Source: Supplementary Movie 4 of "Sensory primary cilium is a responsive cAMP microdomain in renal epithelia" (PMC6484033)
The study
The authors use cultured pig kidney epithelial cells (called LL-CPK1 in the paper) and a cilium-targeted fluorescent sensor to measure cAMP in the cilium and in the cell body of living cells, and test how drugs, hormone and fluid flow act on each.

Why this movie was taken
It is the fluid-flow test, on a single cell without vasopressin or tolvaptan. The cell is seen from the side, so the cilium and the cell body are in view together. The cell expresses 5HT6-mCherry-cADDis. Left panel: mCherry (red), a constant reference that does not report cAMP. Middle: 1/cADDis (green), the cAMP signal inverted so that brighter means more cAMP. Right: mCherry/cADDis ratio, coloured from black and blue (low cAMP) through green to yellow (high). Fluid shear stress of 1.0 dyn/cm2 is applied at 50 s. The stated capture rate is 0.8 image sets per second; a clock in seconds is printed in the right panel. No scale bar is visible in the frames supplied.

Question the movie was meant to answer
Does fluid flow change the cAMP signal in the cilium or in the cell body, and if so how and when?

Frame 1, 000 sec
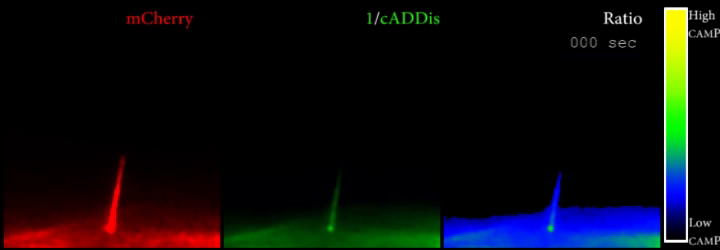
A kidney epithelial cell raises one primary cilium, a microtubule-cored antenna, from its apical surface into the space where tubular fluid would run. A membrane continuous with that of the cell body covers the cilium, but a gate at its base restricts protein exchange, so the cilium can potentially hold its own cAMP level. In both compartments adenylyl cyclases make cAMP, phosphodiesterases destroy it, and PKA is a main reader. The 5HT6 sequence carries the sensor into the cilium, while enough remains in the cell body to report there too. In other work flow bends the cilium, and many studies propose calcium entry through polycystin channels, which could inhibit cyclases such as AC5/6 or activate PDE1; whether that happens in the cilium is disputed. Shear at 50 s will test whether force shifts cAMP in either compartment.

The cell is now at rest, without flow or hormone. Its cilium stands nearly straight with a slight lean, and mCherry fills it from base to tip. The ratio is low along most of the shaft and in most of the cell body, but higher at the ciliary base and in one patch of the cell body. The basal spot may be a local cAMP pool, or merely overlapping cell-body signal in this side view; one frame cannot decide.

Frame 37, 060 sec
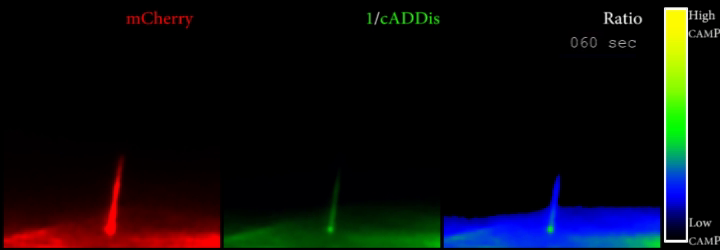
The cell holds both cAMP pools steady through its 50 s of rest, and 10 s into the stated flow period neither has visibly responded. The ratio stays low along the ciliary shaft and in most of the cell body, as expected if cyclases and phosphodiesterases are in balance. The higher ratio at the ciliary base also persists, so it is not momentary noise, though constancy cannot separate a local cAMP pool from overlapping cell-body signal.

The cilium keeps its slight lean, with no deflection beyond its small tip movements before flow. Either the shear has not fully developed at this cell, or it bends the cilium too little, or along the line of sight, to show here.

Ten seconds is early for cAMP: even if calcium entered at once and inhibited cyclases, phosphodiesterases would still have to clear the existing cAMP. A fall from this low baseline would also be harder to see than a rise.

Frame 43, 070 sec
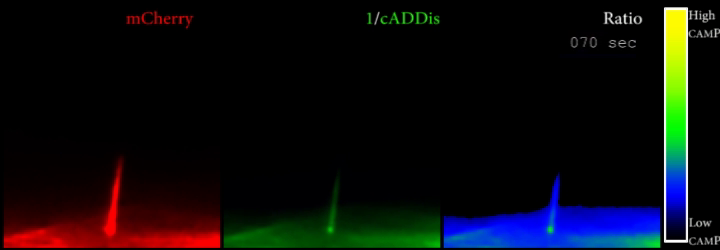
The cell still shows no clear cAMP response 20 s into the stated flow period. The ratio remains low along the ciliary shaft and across most of the cell body, while the higher values at the ciliary base and in the cell-body patch persist. mCherry and the inverted cADDis signal are each about steady, so the flat ratio does not come from two changes cancelling out.

The cilium keeps its lean and nearly straight shape, and its slight displacement is too small to count as bending by flow. Whether this cilium is feeling much force therefore remains unproven.

This argues against a large, immediate cAMP rise in either compartment. It does not exclude upstream signalling: in other renal cells, flow-evoked calcium signals can develop over tens of seconds, and this sensor would not report them directly. If such a signal is inhibiting cyclases here, phosphodiesterases have not yet lowered cAMP enough to show.

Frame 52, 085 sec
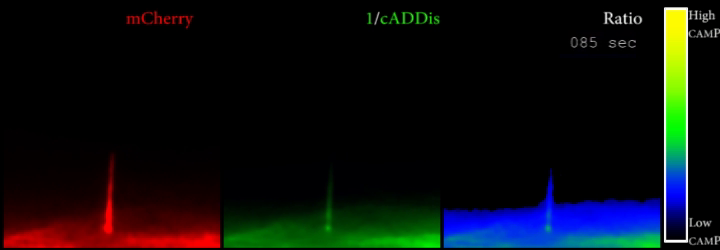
The cilium now swings from its lean to nearly upright, the first clear mechanical change in this movie. At 75 s its lean grew a little, from about 9° to 12–13°; then within 5 s, by 85 s, it stood within about 5° of upright. The shaft stays fairly straight, so it seems to pivot near its base rather than curve along its length. Flow probably pushed it, perhaps reaching full force later than the stated onset, but a shift of the cell or stage could do the same.

cAMP shows no convincing response, because the two cAMP displays contradict each other. In the deep cell body the ratio rises by about a tenth at 75 s, before the swing, while the inverted cADDis signal dims; at 85 s that signal jumps by more than half, yet the ratio does not follow. At the ciliary base, between 80 and 85 s, the ratio falls by about a fifth as the inverted signal brightens. A changed display scale, plus altered focus or overlap, explains these opposite steps better than cyclases or phosphodiesterases. The shaft ratio stays low. A real basal fall would fit phosphodiesterases outpacing cyclases, but it would have to persist once the cilium settles.

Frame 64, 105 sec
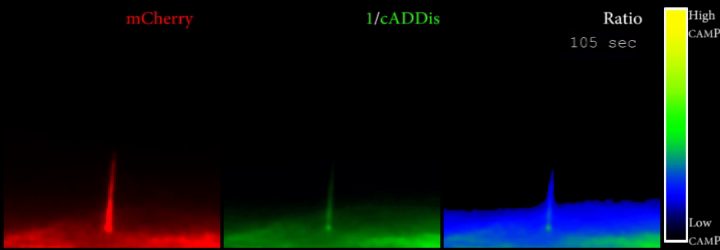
The cilium holds its new, nearly upright posture for the next 20 s, and cAMP does not visibly respond in either compartment. A brief jolt would probably have let the cilium spring back, so its steady position fits continuing drag balanced by the stiffness of the axoneme and its basal anchorage. A lasting shift of the cell or stage would look the same. The tip leans only slightly further, too little to call new bending.

The ratio stays low along the shaft, and the cell body keeps the higher, more diffuse pattern it had reached by 85 s. The basal spot remains weaker than at rest and slips only by a few percent. Because these changes came in abrupt steps at 75 and 85 s and then stopped, altered focus, overlap or display scale explains them better than phosphodiesterases gradually clearing cAMP, though a small, fast drop to a new balance remains possible. By 55 s after stated onset, a large cAMP rise looks unlikely; a modest fall from this low baseline could still be missed.

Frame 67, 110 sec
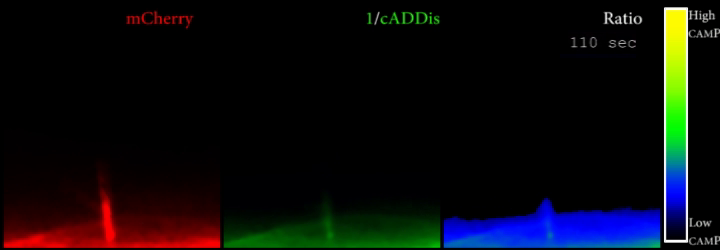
The cilium gives up the upright posture it had held since 85 s: within 5 s its shaft tips about 13° to the opposite side, and its outer part blurs into a faint haze while the lower mCherry shaft stays sharp and bright. A second faint streak lies lower, well out to that side, so the outer shaft was probably swinging during the exposure, as a flexible axoneme anchored at its base could do under changing drag. But the ciliary base and cell surface also sink together, the base by about a tenth of the cilium's visible length, so a shift of the cell or stage contributes. This weakens my earlier reading of steady drag balanced by ciliary stiffness.

The cell's cAMP signal steps down in both compartments in the same 5 s. The ratio falls by about 15–20% in the deep cell body and a tenth at the ciliary base, ending the higher cell-body level seen since 75–85 s. Phosphodiesterases could lower cAMP, but mCherry in the deep cell body dims too and the whole cell moved, so changed focus or position is the simpler cause. The outer shaft vanishes from the ratio because its blurred signal is too weak to display there, not because cAMP has been cleared.

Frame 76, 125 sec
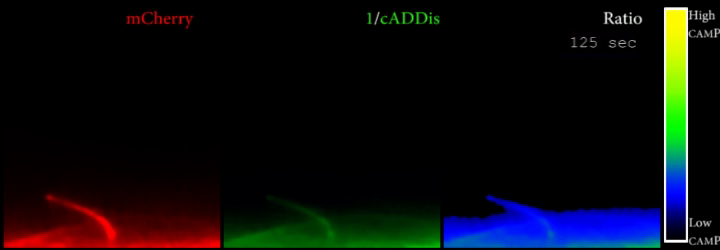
The cilium now bends over under load. At 115 s its outer shaft smears into a fan, as if swinging during the exposure. By 120 s it is sharp again, arched far to one side, and it holds that arch at 125 s. The curve is strongest in the lower shaft while the outer part is nearly straight, as expected of an elastic axoneme anchored at its base, where drag along the shaft produces the largest bending moment. The base and cell surface stay put, so a stage shift cannot explain this arch. Strong flow therefore probably reached this cilium only around 110 s, and my earlier timing of responses from 50 s may have started the clock too early.

cAMP does not visibly follow. The outer shaft reappears at a low ratio, supporting signal blur rather than cAMP loss at 110 s; the weak basal spot and cell body hold steady. Still, about 15 s of clear bending is short for phosphodiesterases to reveal any cyclase inhibition.

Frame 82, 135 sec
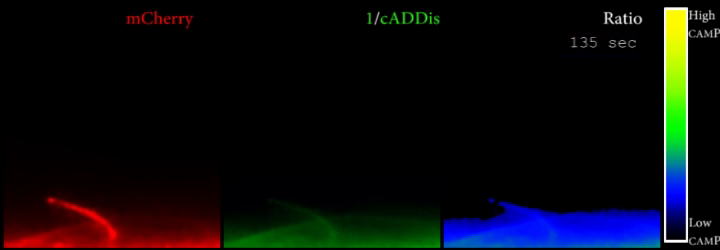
The cell may be starting to lower its cAMP while flow holds the cilium bent. The axoneme keeps its arch for another 10 s, with strongest curvature still in the lower shaft, so drag and elastic recoil look roughly balanced; brief broadening of the outer shaft at 130 s is probably flutter.

Over the same 10 s the ratio slips by about a tenth in the lower shaft and basal spot, and by slightly less in the deeper cell body. In the cilium the inverted cADDis signal dims while mCherry stays steady, so movement alone explains this less well than it did the earlier drops. Phosphodiesterases modestly outpacing cyclases would fit, perhaps through calcium, which this sensor cannot show. In the cell body, however, mCherry dims by about as much as the inverted cADDis signal, so there a focus change is the simpler reading. Bleaching of cADDis should raise its inverse, but the dark background shows that the display was processed, so background or scaling drift remains possible too. Because both compartments dim together, a cilium-specific response is not shown. The gap near the tip is signal too weak to display, not local cAMP loss.

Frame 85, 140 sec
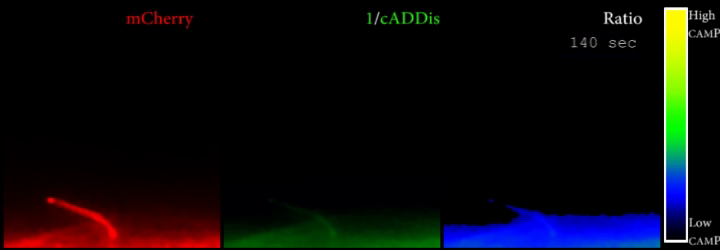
The cell appears to continue its fall in cAMP signal, in both compartments, while flow keeps the axoneme bent. The arch and anchorage are almost unchanged over these 5 s and mCherry along the shaft is steady or slightly brighter, yet the inverted cADDis signal fades further and the ratio drops by more than a tenth in the lower shaft and out of display over a longer stretch below the tip. Because the cilium has not moved, this fits phosphodiesterases removing cAMP slightly faster than cyclases make it. But the outer shaft was already near the display cutoff, so a tiny change could widen that gap.

The cell body falls as well, by about 15% in the deep region on the side the cilium leans toward and only a few percent on the other side. mCherry there now holds or brightens, so the dimming seen at 135 s does not explain this step. The out-of-focus haze above the cell loses inverted cADDis signal too, however, so a background or focus shift could lower everything at once. A fall shared by both compartments remains possible; a mainly ciliary decline is not shown.

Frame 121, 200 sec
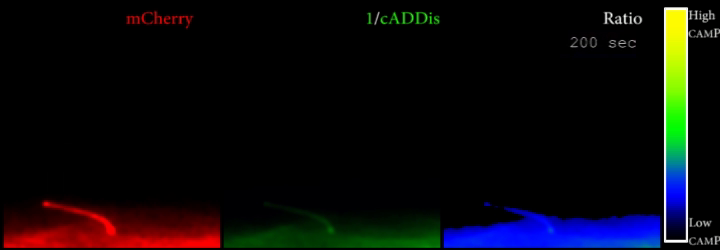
The cell keeps a lower cAMP signal through another minute of bending. The outer ciliary shaft does regain a continuous low ratio by 145–150 s, but that thin region hovers around the display cutoff. The better-measured lower shaft and the deep cell body do not recover: through 190 s both stay about 10–20% below their ratio at 125 s, although mCherry in the shaft and cell body is no dimmer than it was then. The drop at 125–145 s was therefore a step to a new level, not a passing dip.

Phosphodiesterases settling into a slightly lower balance with cyclases would fit, within about 30 s of strong bending. But the inverted cADDis signal fell by a similar absolute amount in the cell body and in the haze above it, which a background or focus change would do. The cilium's basal spot brightens a little by 150 s as mCherry at the base sharpens, so focus explains that more simply than a local cAMP pool rebuilding.

The axoneme remains arched, its tip settling only slightly closer to the cell, as expected if drag and elastic recoil are balanced. In the last 10 s the whole shaft dims again, reopening a short gap below the tip at 200 s.

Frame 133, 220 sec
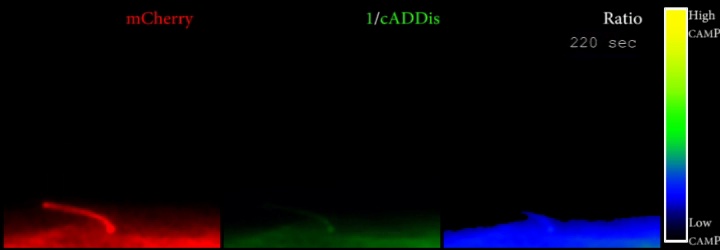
The cell now probably lets its cAMP signal slip further, most visibly in the cilium, while flow keeps the axoneme bent. Over 20 s the measurable ratio retreats from the outer shaft toward the base: the tip signal fades out by 215 s, and the last 5 s bring the largest loss. mCherry still marks the whole arched shaft and dims by only about a tenth, so the cilium has neither shortened nor moved away. The inverted cADDis signal falls by a third to a half along the shaft, opposite to what bleaching of cADDis would do.

Phosphodiesterases modestly outpacing cyclases would fit, about 100 s after the arch formed. The retreat need not be a wave of falling cAMP: a uniform drop would cross the display cutoff first in the faint outer shaft.

The basal spot loses about a tenth of its ratio and the deep cell body on the side the cilium leans toward does too, but the deep region on the other side hardly changes. The fall is thus strongest in the cilium without being clearly restricted to it, and background drift could contribute. This loss would have to persist to count as a second step down.

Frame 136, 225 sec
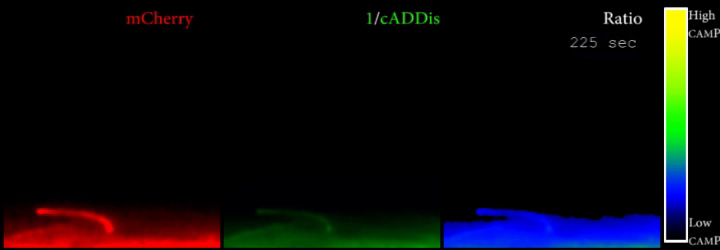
The cilium bends further under load, while the further cAMP loss of the previous 20 s reverses within 5 s. Its base stays in place as the tip drops toward the cell, leaving the outer shaft nearly parallel to the surface and the curve still concentrated in the lower shaft. Stronger drag would do this to an anchored, elastic axoneme, though one step cannot separate that from a fluctuation.

The inverted cADDis signal brightens along the outer shaft, and a low ratio is again measurable to the tip. The basal spot recovers most of what it lost after 200 s. The cell body brightens on the side the cilium leans toward, in mCherry as well as in the inverted cADDis signal, but hardly changes on the other side. A shift in focus or in the cell's position, with more cell-body haze behind the lowered shaft, probably lifted these regions together. A real cAMP rise cannot be excluded, but it would have to coincide with the movement. The further decline I proposed at 220 s therefore fails its persistence test; the lower shaft simply returns to its level at 200 s.

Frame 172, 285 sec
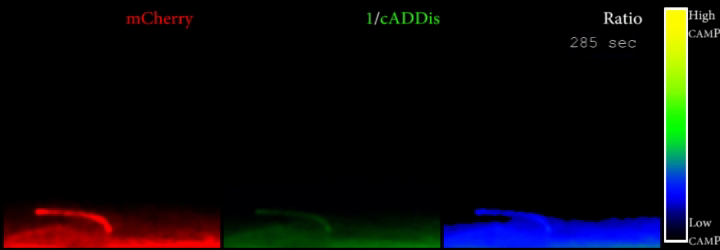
The cell keeps its cilium bent for another minute without a clear cAMP response. The tip stays low and the outer shaft nearly parallel to the cell surface, so the added bend at 225 s was a lasting step rather than a fluctuation, with drag and axonemal recoil probably balanced again.

The shaft holds a continuous low ratio out to its tip. This further weakens the decline proposed at 220 s and argues against sustained bending driving a large cAMP change in the cilium.

In the last 10–20 s the inverted cADDis signal dims slightly in the cell body, the basal spot fades a little, and the gap between shaft and cell margin widens. Phosphodiesterases slightly outpacing cyclases could do this, now almost three minutes after the arch formed. However, the mCherry haze near the surface also thins, so less out-of-focus light or background drift is at least as likely, and similar dips have already reversed.

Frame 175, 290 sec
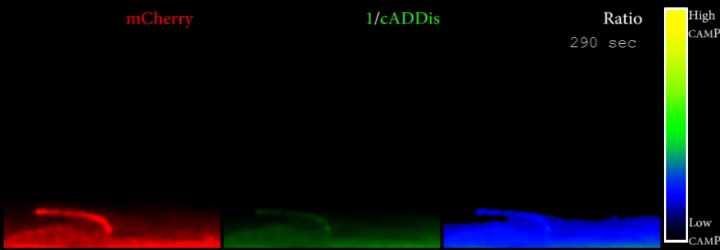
The cell holds steady for these 5 s: its cilium stays arched over the surface with base, curve and tip in place, and neither compartment visibly changes its cAMP. The ratio remains low but continuous to the ciliary tip, and the basal spot and deep cell body show no clear further fall. The gap between shaft and cell margin even closes slightly, so the slight dimming noted at 285 s is not progressing. That gives no support to phosphodiesterases steadily clearing cAMP, though a small drop to a new balance would also look flat.

Almost three minutes after the strong arch formed, the axoneme is still under load, so lack of bending cannot explain the missing response. Cyclases and phosphodiesterases probably remain near balance in both cilium and cell body. If bending does admit calcium, which this sensor cannot report, it has not produced a large cAMP change here; a modest fall from this low baseline remains possible.

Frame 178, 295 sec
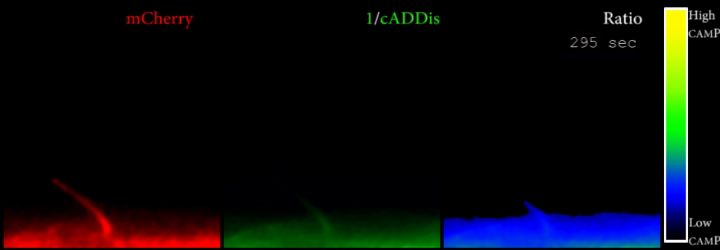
The cilium springs partway back toward upright: within 5 s its tip lifts well clear of the cell and the arch opens, while the base stays in place. It still leans to the same side with a gentle lower curve. This is how an elastic, anchored axoneme would recoil if drag fell, so flow probably weakened or fluctuated here, although rotation out of the image plane could contribute.

The ratio disappears from the outer shaft, but mCherry also dims there and the inverted cADDis signal nearly vanishes, so this is probably weak signal falling below the display cutoff as the shaft leaves the cell-body haze, not cAMP clearance. My use of the continuous tip ratio at 285 s as evidence against a ciliary decline was therefore too strong, since haze probably helped it show. The measurable lower shaft stays low.

The cell body, in contrast, gains more than a tenth in ratio on both sides of the cilium, and the basal spot gains about as much. The inverted cADDis signal there rises by about a quarter to a third, while mCherry brightens by less than a tenth in most of it. Cyclases released from inhibition would fit, but the rise arrives with the recoil and in the haze as well, so changed focus or position could also produce it.

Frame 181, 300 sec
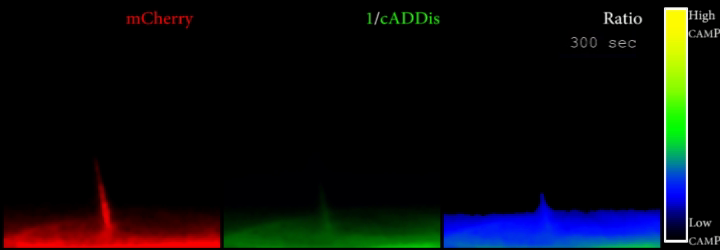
The cilium completes most of its recoil: within another 5 s it swings up to about 10° from upright and its lower curve largely straightens, while the base stays in place. Its visible mCherry length is about the same as at 295 s, so the shaft mainly rotated within the image plane, making the out-of-plane tilt I raised less likely. After about three minutes of bending the axoneme is still springy, and the drag on it has probably fallen sharply or stopped, although the background gives no end time for flow. It keeps a slight lean toward the side it was bent to, so some drag may remain or its basal anchorage may have shifted.

The two compartments now differ. The cell body rises again, so that its deep ratio is about 20–25% above 290 s on both sides, close to its level just after the 110 s step. The lower shaft stays low: compared with the upright posture at 90 s, at similar mCherry brightness, its ratio is about 30% lower and its inverted cADDis signal above background is roughly halved. That fits a modest fall in ciliary cAMP that unloading has not reversed, though focus on the two occasions may differ. The outer shaft is too faint to judge.

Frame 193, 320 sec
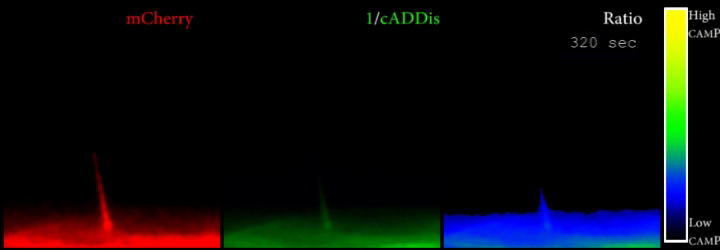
The cilium settles after its recoil: it stays nearly straight, with a slight lean, for 20 s and neither springs further back nor bends again. Most of the return took under 10 s, so the axoneme behaves elastically, and the steady posture suggests that drag has stopped or become weak and constant. The remaining lean could be residual drag or a natural resting angle at its basal anchorage.

The cell body holds the higher ratio it reached by 300 s, with the same deep patch, but does not rise further. mCherry there brightens by about a fifth in these 20 s without the ratio changing. If bending had been suppressing cyclases, the rise at 295–300 s could be their release, but it came as a step with the recoil and then stopped, so movement or focus remains as likely. The lower shaft shows no such rise: it stays low and is measurable only slightly further out, while the outer shaft remains too faint to judge. A small basal spot returns from 305 s, but mCherry sharpens into a compact spot there at the same moment, so the base coming into better focus explains it more simply than cyclases refilling a local pool.

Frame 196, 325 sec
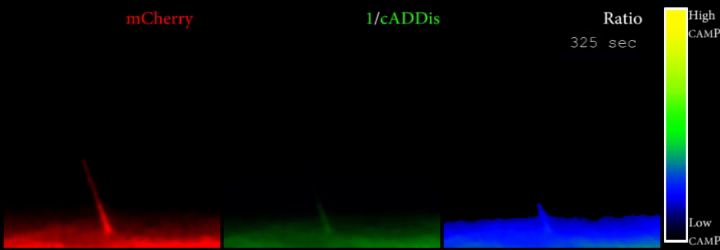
The cilium tips again toward the side it was bent to: within 5 s its lean grows from about 12° to 20° while the shaft stays nearly straight and its mCherry length barely changes. It therefore pivots near its base rather than arching as it did under strong load. Modest drag may have returned, which would weaken my 320 s reading that flow had stopped or become constant. But the ciliary base and cell surface also sink slightly together, as at 110 s, so movement of the cell or stage contributes.

cAMP shows no convincing response. The measurable ratio retreats toward the ciliary base, the basal spot fades, and the deep cell body drops by about 15%, losing more than half of the rise it made at 295–300 s. There mCherry and the inverted cADDis signal each fall by about a quarter, so changed focus or position explains the drop better than phosphodiesterases lowering cAMP. A step up and a step down that both arrive with movement also make the earlier rise less likely to be cyclases recovering. The fading basal spot again supports focus over a refilled cAMP pool.

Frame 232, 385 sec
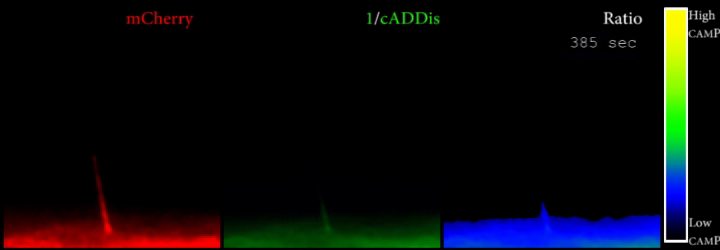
The cilium slowly rights itself over this minute: its lean falls by nearly half in small steps, while its base stays in place and its mCherry length barely changes. Unlike the recoil at 295–300 s, which took under 10 s, this return is gradual. A weak residual drag may be fading, or the basal anchorage or axoneme may be creeping back viscoelastically; slow drift of the cell cannot be excluded. If the tilt at 325 s did reflect renewed drag, that drag was weak and did not last at full strength.

The cell shows no clear cAMP change about 85 s after the main unloading, so release from bending has not caused a large rebound. The lower shaft keeps a low ratio over a similar length, the basal spot stays weak, and the cell body is nearly steady. The drop at 325 s therefore looks like a single step that came with movement, not ongoing phosphodiesterase clearance. mCherry in the outer shaft remains faint, so that region still cannot be judged.

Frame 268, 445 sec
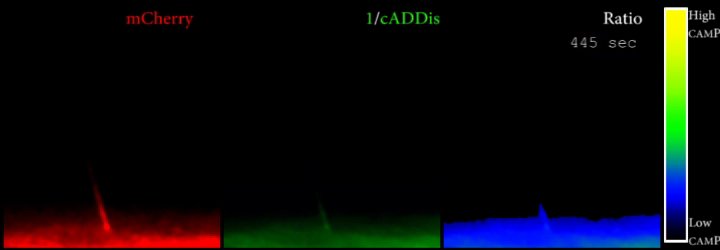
The cilium gives back part of its slow righting: its lean increases again, mostly between 395 and 415 s, then holds, while the base stays in place and the lower shaft remains nearly straight. The reversal weakens my 385 s reading of fading drag or one-way viscoelastic recovery. A compliant basal anchorage yielding to weak, varying drag, or slow movement of the cell, now fits better. From about 405 s mCherry fades in the outer shaft but stays bright at the base, so the tip is probably tilting out of focus. Bleaching alone should dim the whole shaft, and this fading does not show that the cilium has shortened.

cAMP shows no convincing change almost 2.5 minutes after the main unloading. The lower shaft keeps a low ratio over a similar length, and the cell body stays low with its slightly higher deep patch. Cyclases and phosphodiesterases therefore probably remain near balance in these measurable regions, with no large delayed rebound. The outer shaft still cannot be judged.

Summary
A kidney epithelial cell's primary cilium is an elastic axoneme anchored at its base, inside a membrane that can hold its own cAMP pool, set by adenylyl cyclases and phosphodiesterases. At rest (0–50 s) the cilium leaned about 9° and was nearly straight. Shear was stated to begin at 50 s, but clear movement came later: the cilium swung upright by 85 s, tipped over at 110 s and was arched about 60° by 120 s. It stayed bent for almost three minutes, reaching about 75° after a further step at 225 s, then recoiled within 10 s (295–300 s). Afterwards it leaned 10–20° toward the bent side until 445 s, as its outer part faded, probably out of focus.

The cAMP signal showed no large, sustained rise. The cell-body ratio rose at 75–85 s, fell in steps at 110 s and 125–145 s, rose again at 295–300 s and fell at 325 s; all but the 125–145 s fall coincided with movement or a change of display scale. The lower ciliary shaft fell at 125–145 s and never regained its starting level. A further ciliary dip around 200–220 s reversed at 225 s.

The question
The movie answers this partly. It argues against a large, sustained cAMP rise in either compartment: in the authors' vasopressin and forskolin movies the cell-body ratio rose two- to threefold, and nothing like that happens here. It favours a modest fall, clearer in the cilium. Between two similar upright postures, 90 s before the strong bend and 300 s after it, mCherry in the lower shaft is equal, yet the shaft ratio is about 30% lower; the cell body is only 10–20% lower. The shaft fell mainly at 125–145 s, within about 30 s of strong bending, and did not recover on unloading. Calcium inhibiting cyclases or activating phosphodiesterases could do this, but nothing here reports calcium.

The fall is not proven to be caused by flow. The displayed ratio follows the inverted cADDis image almost exactly, with no visible mCherry correction, and its scale changed at 75 and 85 s, so basal values before and after cannot be compared directly. The 125–145 s drop also appears in out-of-focus haze, the outer shaft was often too faint to judge, and there is one cell with no no-flow control.

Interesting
The cilium's strong bend appears about 60–70 s after stated shear onset. Flow may have built up late, or the basal anchorage may have yielded gradually. I am confident of the delay but not its cause; tracer beads beside the cilium would time local flow.

The axoneme recoils within 10 s at 295–300 s, yet ends leaning toward the bent side, opposite to its resting lean. In collecting-duct cells, cilia often fail to regain their resting angle after flow, and both shaft and basal anchorage stiffen (PMC4736039). A reset anchorage is therefore plausible here, but residual flow or cell movement would look similar. Recording posture before and after verified flow stop, with a basal-body marker and cell-surface landmarks, would test it.

The ciliary base starts with a higher ratio than the shaft, and the vasopressin cell also has a basal spot at rest. This could be a local cAMP pool near the ciliary gate, but I have low confidence: the spot fades and returns with focus and overlaps the cell body, and the displayed ratio follows signal brightness. In other cells the same sensor design reported higher basal cAMP in the cilium than in the cell body (PMC10226274), so the dim shaft here should not be read as lower cAMP. Three-dimensional imaging with a cAMP-insensitive cADDis control, then cyclase or phosphodiesterase inhibition, could distinguish these.

